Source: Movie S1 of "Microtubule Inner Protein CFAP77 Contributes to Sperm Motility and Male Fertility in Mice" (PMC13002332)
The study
The authors make Cfap77 knockout (KO) mice with CRISPR-Cas9 and examine male fertility, sperm form, sperm movement and sperm proteins. CFAP77 and TEKTL1 are both proteins found inside the microtubule doublets of the sperm tail. Tektl1 KO males, made earlier by the same group, are also examined.

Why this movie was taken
It accompanies the computer-assisted sperm motility analysis (Hamilton Thorne CEROS II). Sperm from the cauda epididymis were released into a drop of TYH capacitation medium and kept at 37°C with 5% CO2. No fluorescent marker is described; sperm appear as bright objects on a dark background. Six panels: rows are wild type (WT, top), Cfap77 KO (middle) and Tektl1 KO (bottom); columns are 10 minutes (left) and 120 minutes (right) of incubation, which the authors use for non-capacitated and capacitated sperm. These are incubation times, not a running clock. Frame interval and scale are not given, and many frames are repeats.

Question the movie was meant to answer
How do sperm of each genotype move at each of the two incubation times?

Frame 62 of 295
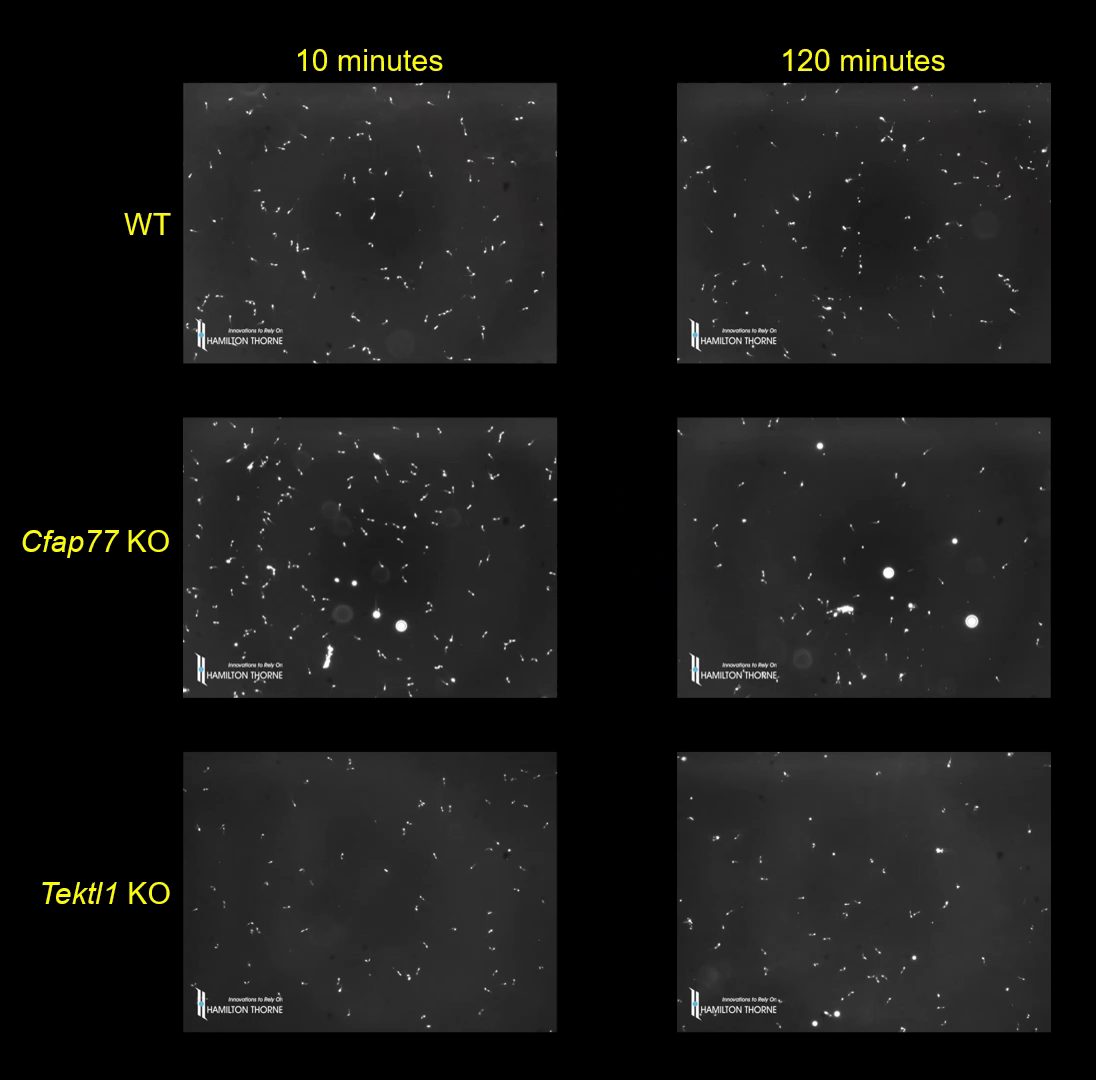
Mouse sperm swim by bending a flagellum built on nine outer microtubule doublets around a central pair. ATP-driven dyneins slide neighbouring doublets, and the axoneme's restraints turn that sliding into travelling bends. Structural work places CFAP77 at the outer junction, where the B-tubule joins the A-tubule, and TEKTL1 (also called CCDC105) in a long filament between protofilaments A11 and A12 that touches CFAP77; in another mouse *Cfap77* knockout, CCDC105 was lost from sperm too (PMC12551952). The two knockouts therefore probably weaken the same seam, with *Cfap77* loss removing more of it. In capacitating medium, bicarbonate-driven cAMP signalling, cholesterol loss and CatSper calcium entry normally shift many sperm from a fairly symmetrical, progressive beat to high-amplitude, asymmetrical hyperactivation, which should strain doublets more.

All three genotypes have released separate sperm with heads and at least proximal tails: scattered light shows compact heads, many with a short tail segment or second bright spot, pointing in many directions. Thin distal tails are barely resolved, so beat shape must be inferred largely from head paths. *Cfap77* KO sperm are crowded at 10 minutes and sparser at 120, but these are separate fields, so this does not show cell loss. The bright round bodies and clumps there are probably non-sperm cells, droplets or aggregates. The opening title says playback is at one tenth of real speed. One frame cannot reveal who is swimming.

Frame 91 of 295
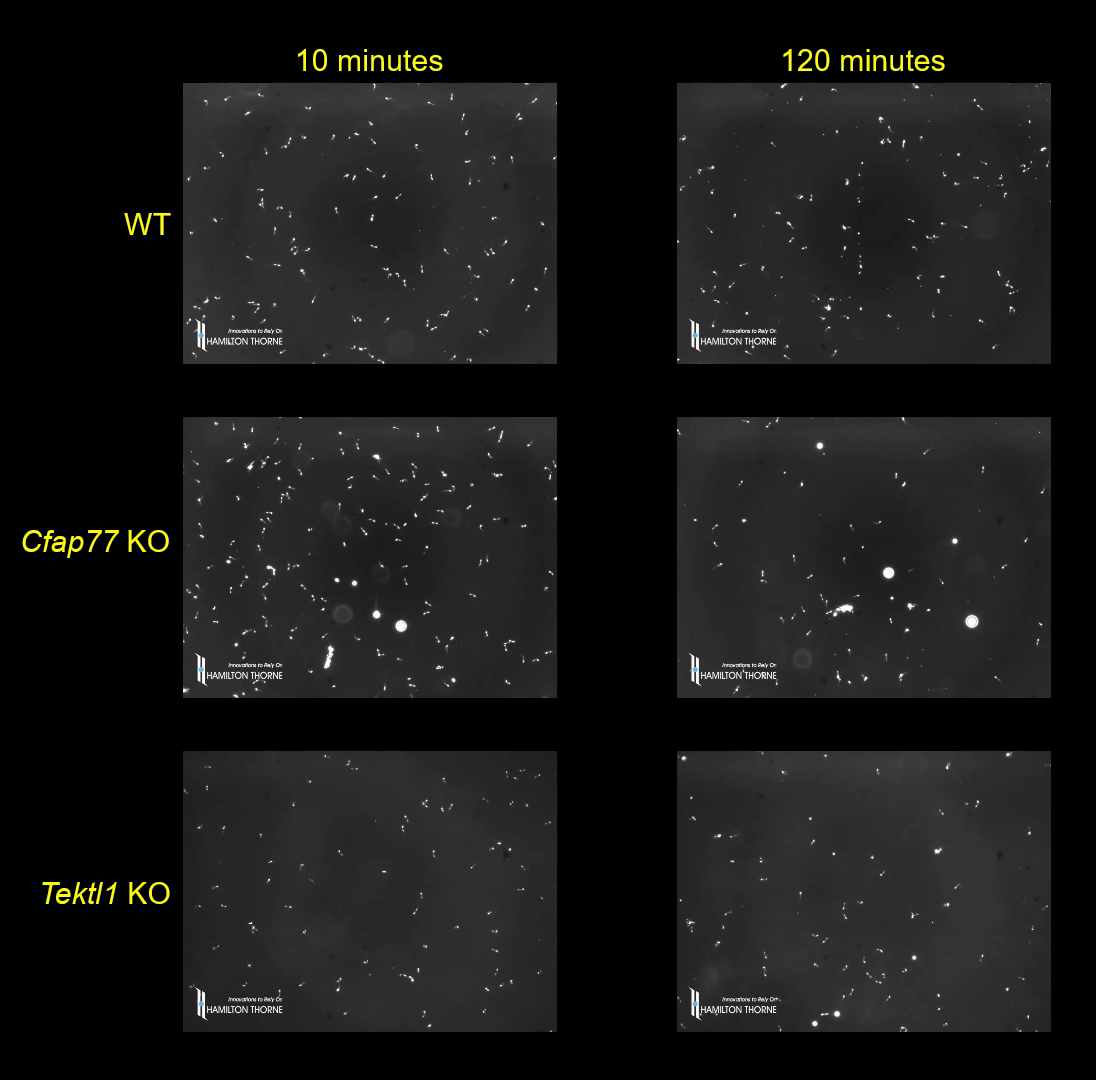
Most WT sperm at 10 minutes are already under way: heads swing and step forward, each in its own direction, by nearly half the length of the head plus bright midpiece. The bright central cell also changes outline as it moves. A flattened mouse sperm head scatters light differently as the flagellum yaws or rolls it, so its brightness change is probably reorientation, though a slight focus change could look similar. The round bodies in the *Cfap77* KO samples hold position, arguing against strong fluid drift there.

At one tenth speed, and at the 60 images per second usual for such analysers, this interval probably lasts only about 0.08 second, around half a head swing. Even so, about half of *Tektl1* KO cells at 10 minutes have visibly shifted, against about one in five *Cfap77* KO cells at 10 minutes and one in ten at 120. Sperm that look still cannot yet be called immotile, and longer head tracks are needed to separate forward swimming from wobble or hyperactivated turning.

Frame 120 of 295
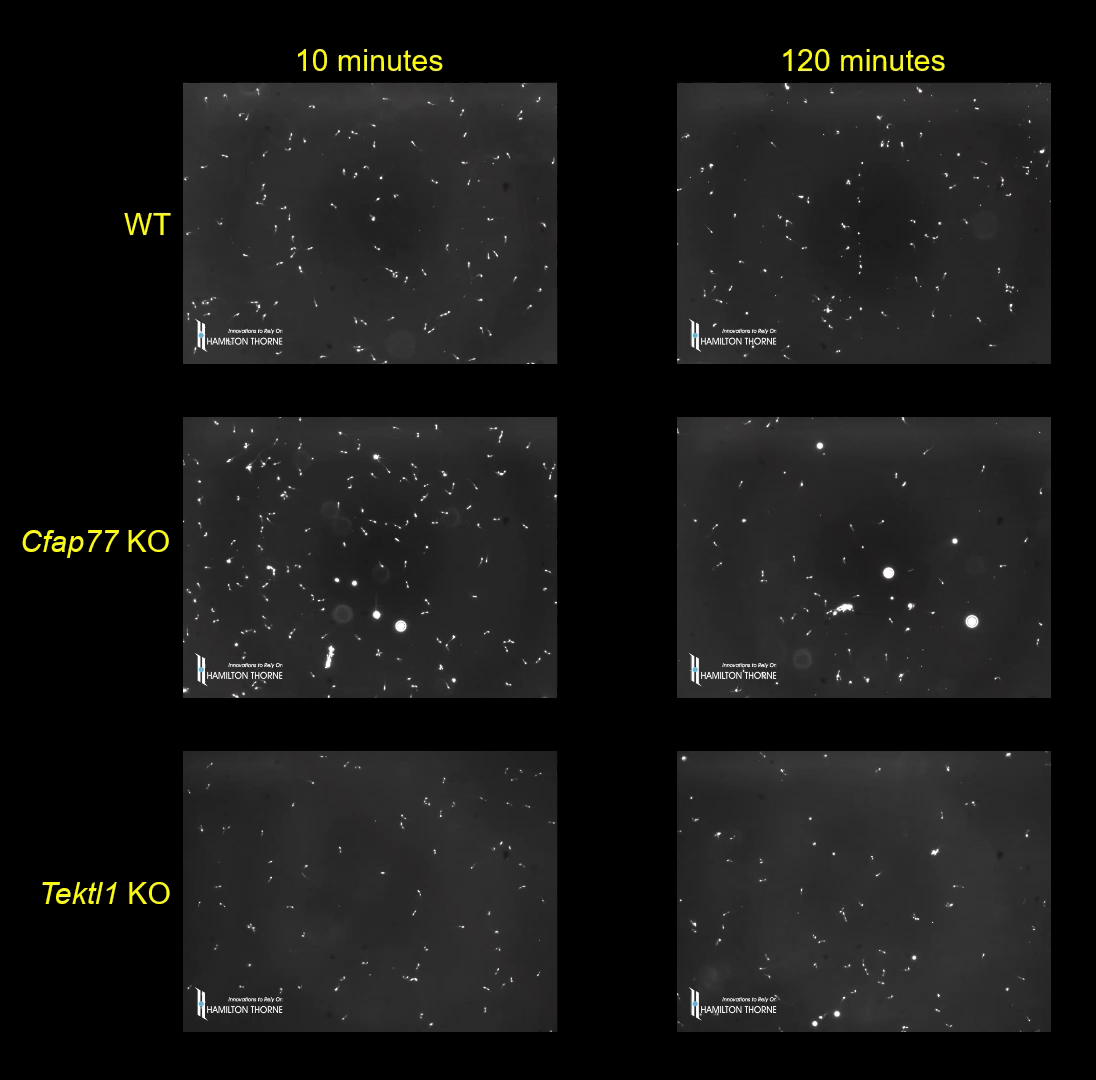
Some sperm lacking CFAP77 still generate bending force: at 10 minutes, individual heads advance or swing in different directions while the round bodies and the large clump among them stay almost put. Shared fluid flow would carry neighbours together, and sperm are too large to diffuse this far so quickly. At this scale viscosity also stops a sperm almost as soon as its tail stops, so these cells probably have working dyneins. CFAP77 therefore does not seem essential for bending itself, though its loss could still weaken the beat or make it less efficient. Many of their neighbours do not move at all.

Most WT sperm at 10 minutes keep advancing, now nearly one head-and-midpiece length from where they began. More than half of *Tektl1* KO cells at both times also shift clearly, so loss of TEKTL1 leaves most tails beating. WT sperm at 120 minutes zigzag more widely as they go; several small spots in a straight row near the centre of that field never move and are probably debris, not immotile sperm.

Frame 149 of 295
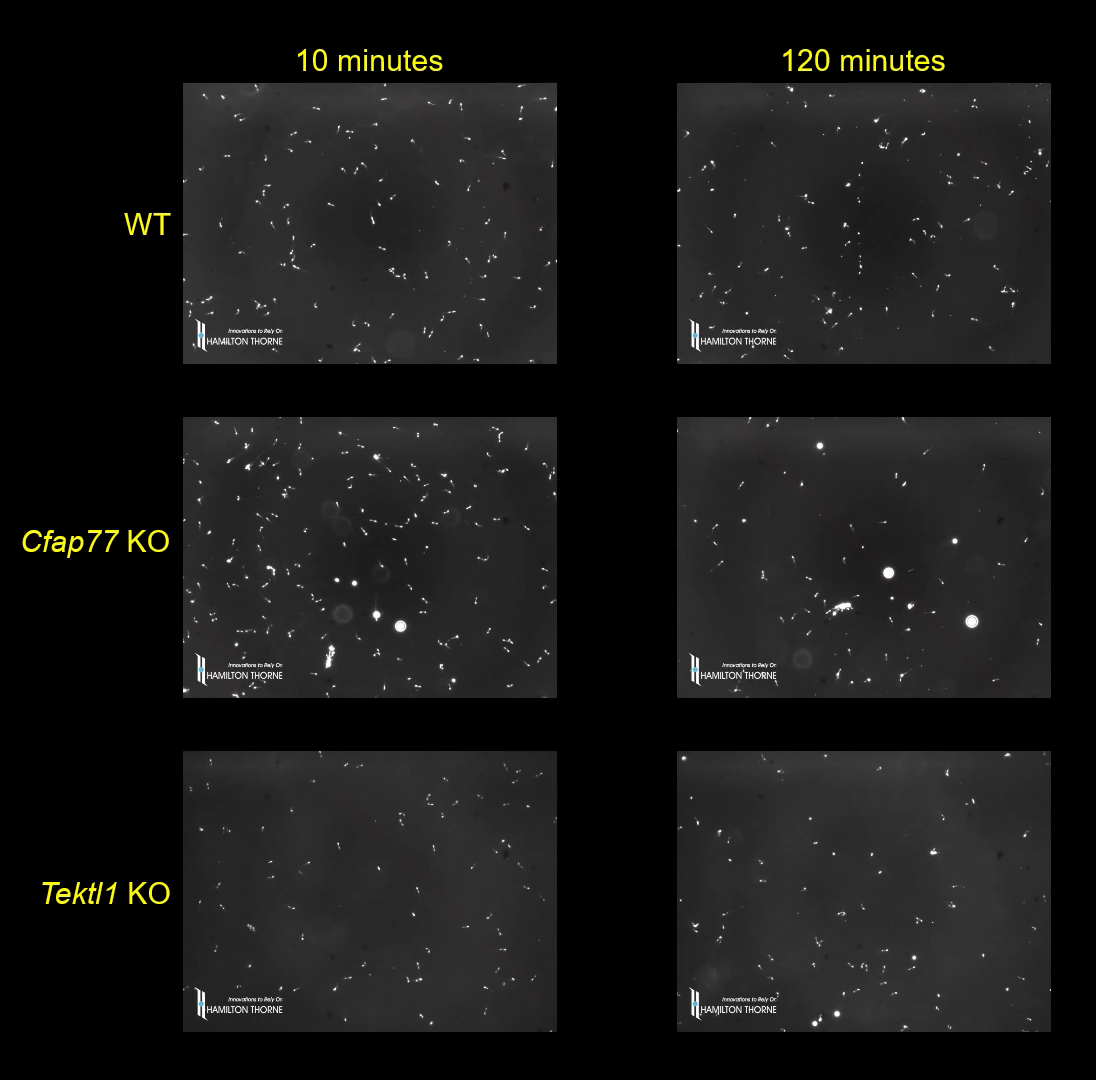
WT sperm at 10 minutes are moving forward as their heads swing from side to side, as expected when bends travelling down the tail push its front end alternately sideways while driving the cell ahead. Most have now gone more than one head-and-midpiece length along fairly straight courses. The central cell, slower than most, lengthens into a streak again, which favours reorientation over a steady focus change, although brief vertical movement is still possible.

*Tektl1* KO sperm at both times also make net progress, though less than early WT over the same time, so they bend their tails and propel themselves. Sperm lacking CFAP77 divide into two kinds at 10 minutes: some advance slowly in unrelated directions, while others keep their places beside the fixed round bodies. At 120 minutes only a few of them shift. WT sperm at 120 minutes cover slightly less net distance than at 10 minutes, with wider zigzags, a hint of the change expected with hyperactivation but not proof of it.

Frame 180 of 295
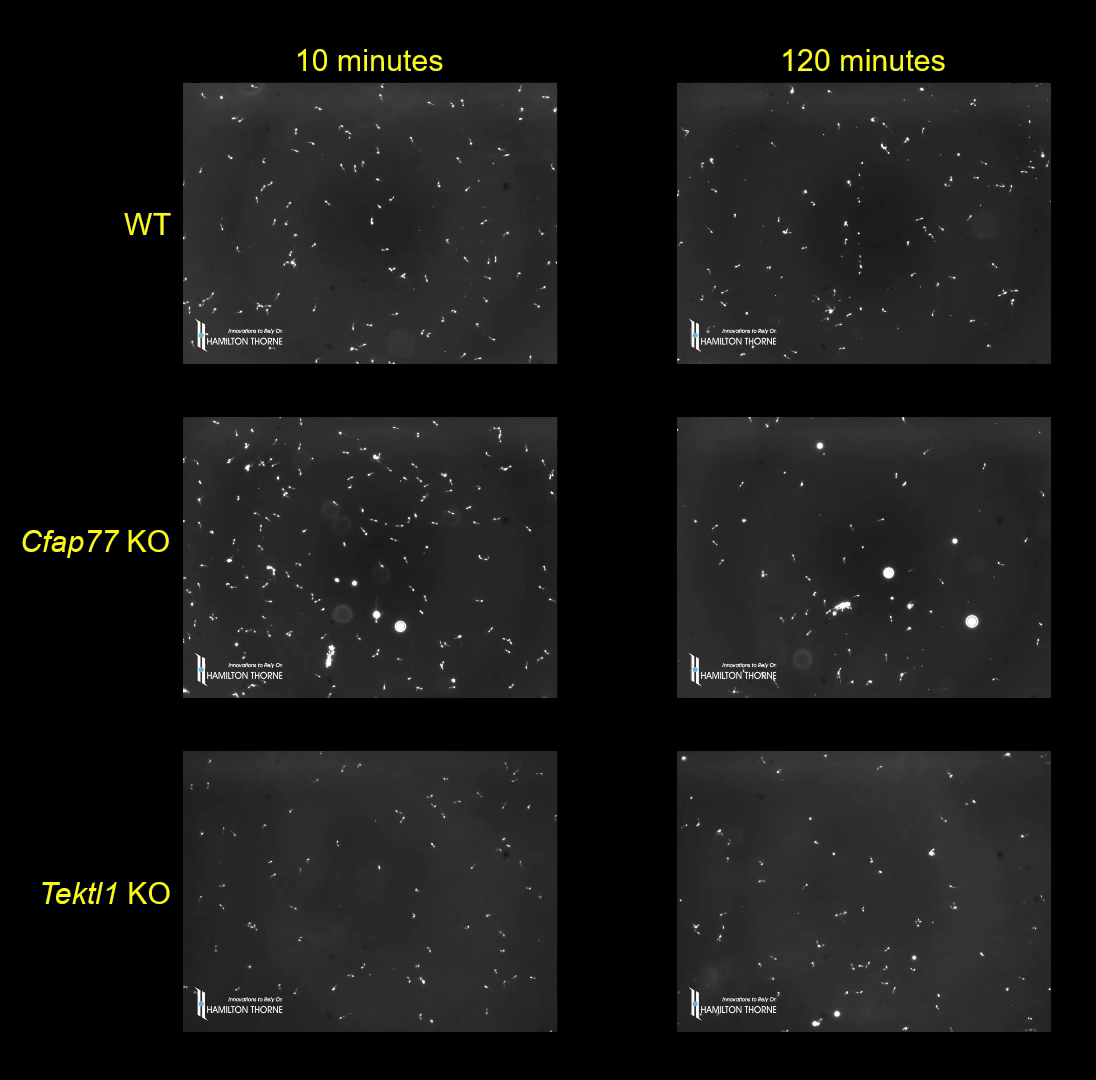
Early WT sperm keep converting their beat into forward travel: by now most are about one and a half head-and-midpiece lengths from their first positions. At 10 minutes the central cell is an exception, creeping only slightly while its head yaws or rolls. At 120 minutes, WT cells right of centre shift and turn independently, their heads swinging widely between steps.

*Tektl1* KO sperm also continue to advance at both times, many of those at 120 minutes along bending rather than straight courses, which suggests a beat biased to one side. *Cfap77* KO sperm at 10 minutes still include slow swimmers among many cells that hold position; at 120 minutes most hold position. At this scale, a tail must pass bends along its length to push the cell forward, since a purely back-and-forth stroke gives almost no net thrust. The stationary knockout cells could have poorly propagated bends, be stuck to the chamber surface, or be dead. Since almost every early WT cell has moved in the same time, short elapsed time alone no longer explains them.

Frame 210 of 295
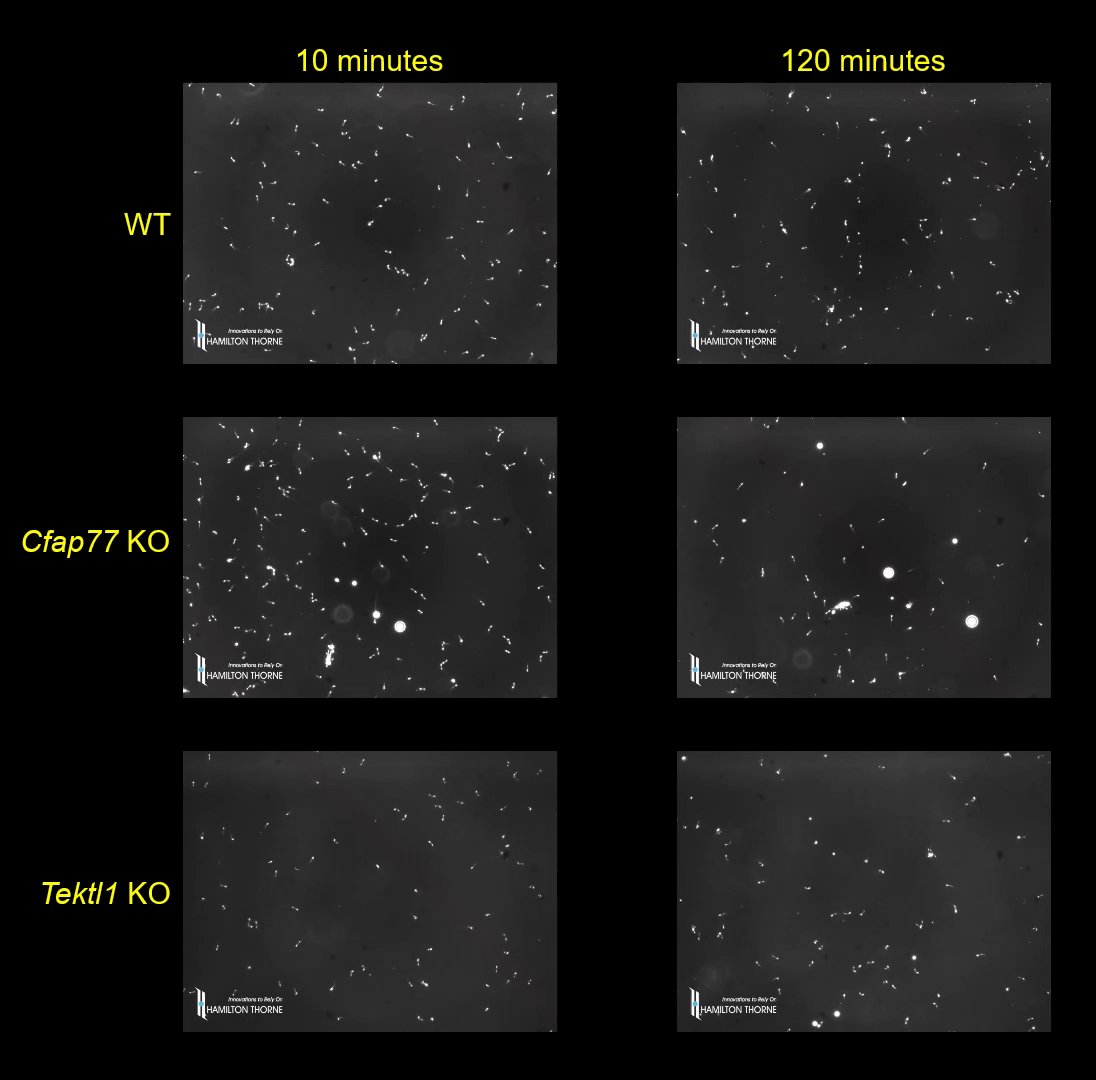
Early WT sperm are swimming into one another's paths: below and left of centre, several cells that approached from different sides now overlap in a tight ring or hook, so it is a meeting of neighbours rather than one sharply bent sperm. The central cell tilts and creeps on. At 120 minutes, a few WT heads right of centre again rearrange independently with wide swings; this suits hyperactivation, but the tails are too faint to show its asymmetrical bends.

*Cfap77* KO sperm at 10 minutes remain mixed, some progressing slowly and others still. One hooked object near the upper right is two sperm in contact: a short cell has moved up against the end of a longer, brighter one, and the angle between them is changing. *Tektl1* KO sperm at both times keep advancing, less far than early WT. At 120 minutes most *Cfap77* KO cells hold position, while the bright clump there tilts slowly beside round bodies that do not move, so something is pushing it locally, perhaps sperm attached to it.

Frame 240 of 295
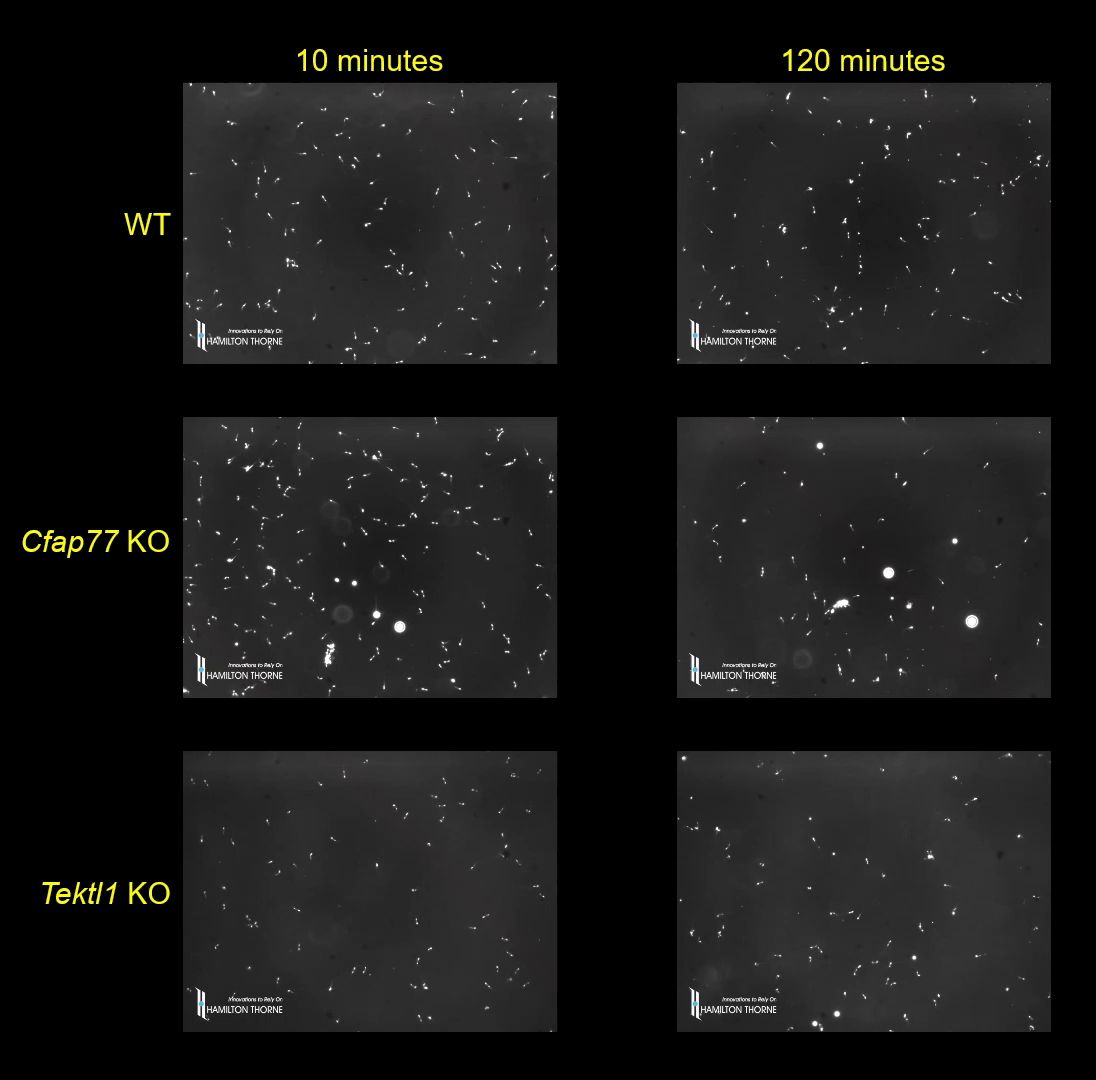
Early WT sperm go on separating from and passing one another, turning tail bending into displacement. At 10 minutes, the tight hook left of centre loosens into a cluster of several heads, confirming overlapping sperm, and the cluster below centre spreads out with heads going different ways, which suits self-propulsion better than shared flow. Most cells are now more than two head-and-midpiece lengths from where they started. The bright central cell still rolls while it creeps.

In the *Cfap77* KO at 10 minutes, some heads again shift separately beside the almost fixed round bodies, many others stay put, and the two touching sperm near the upper right alter their angle. Most *Tektl1* KO cells advance at both times. In *Tetrahymena*, losing CFAP77 cuts swimming speed by up to 40% and lowers beat frequency without stopping cilia (PMC10105768), but another mouse knockout left males infertile with much weaker progressive motility (PMC12551952). The many still cells here fit that stronger sperm defect better. WT sperm at 120 minutes keep zigzagging independently, with no complete hyperactivated turn resolved.

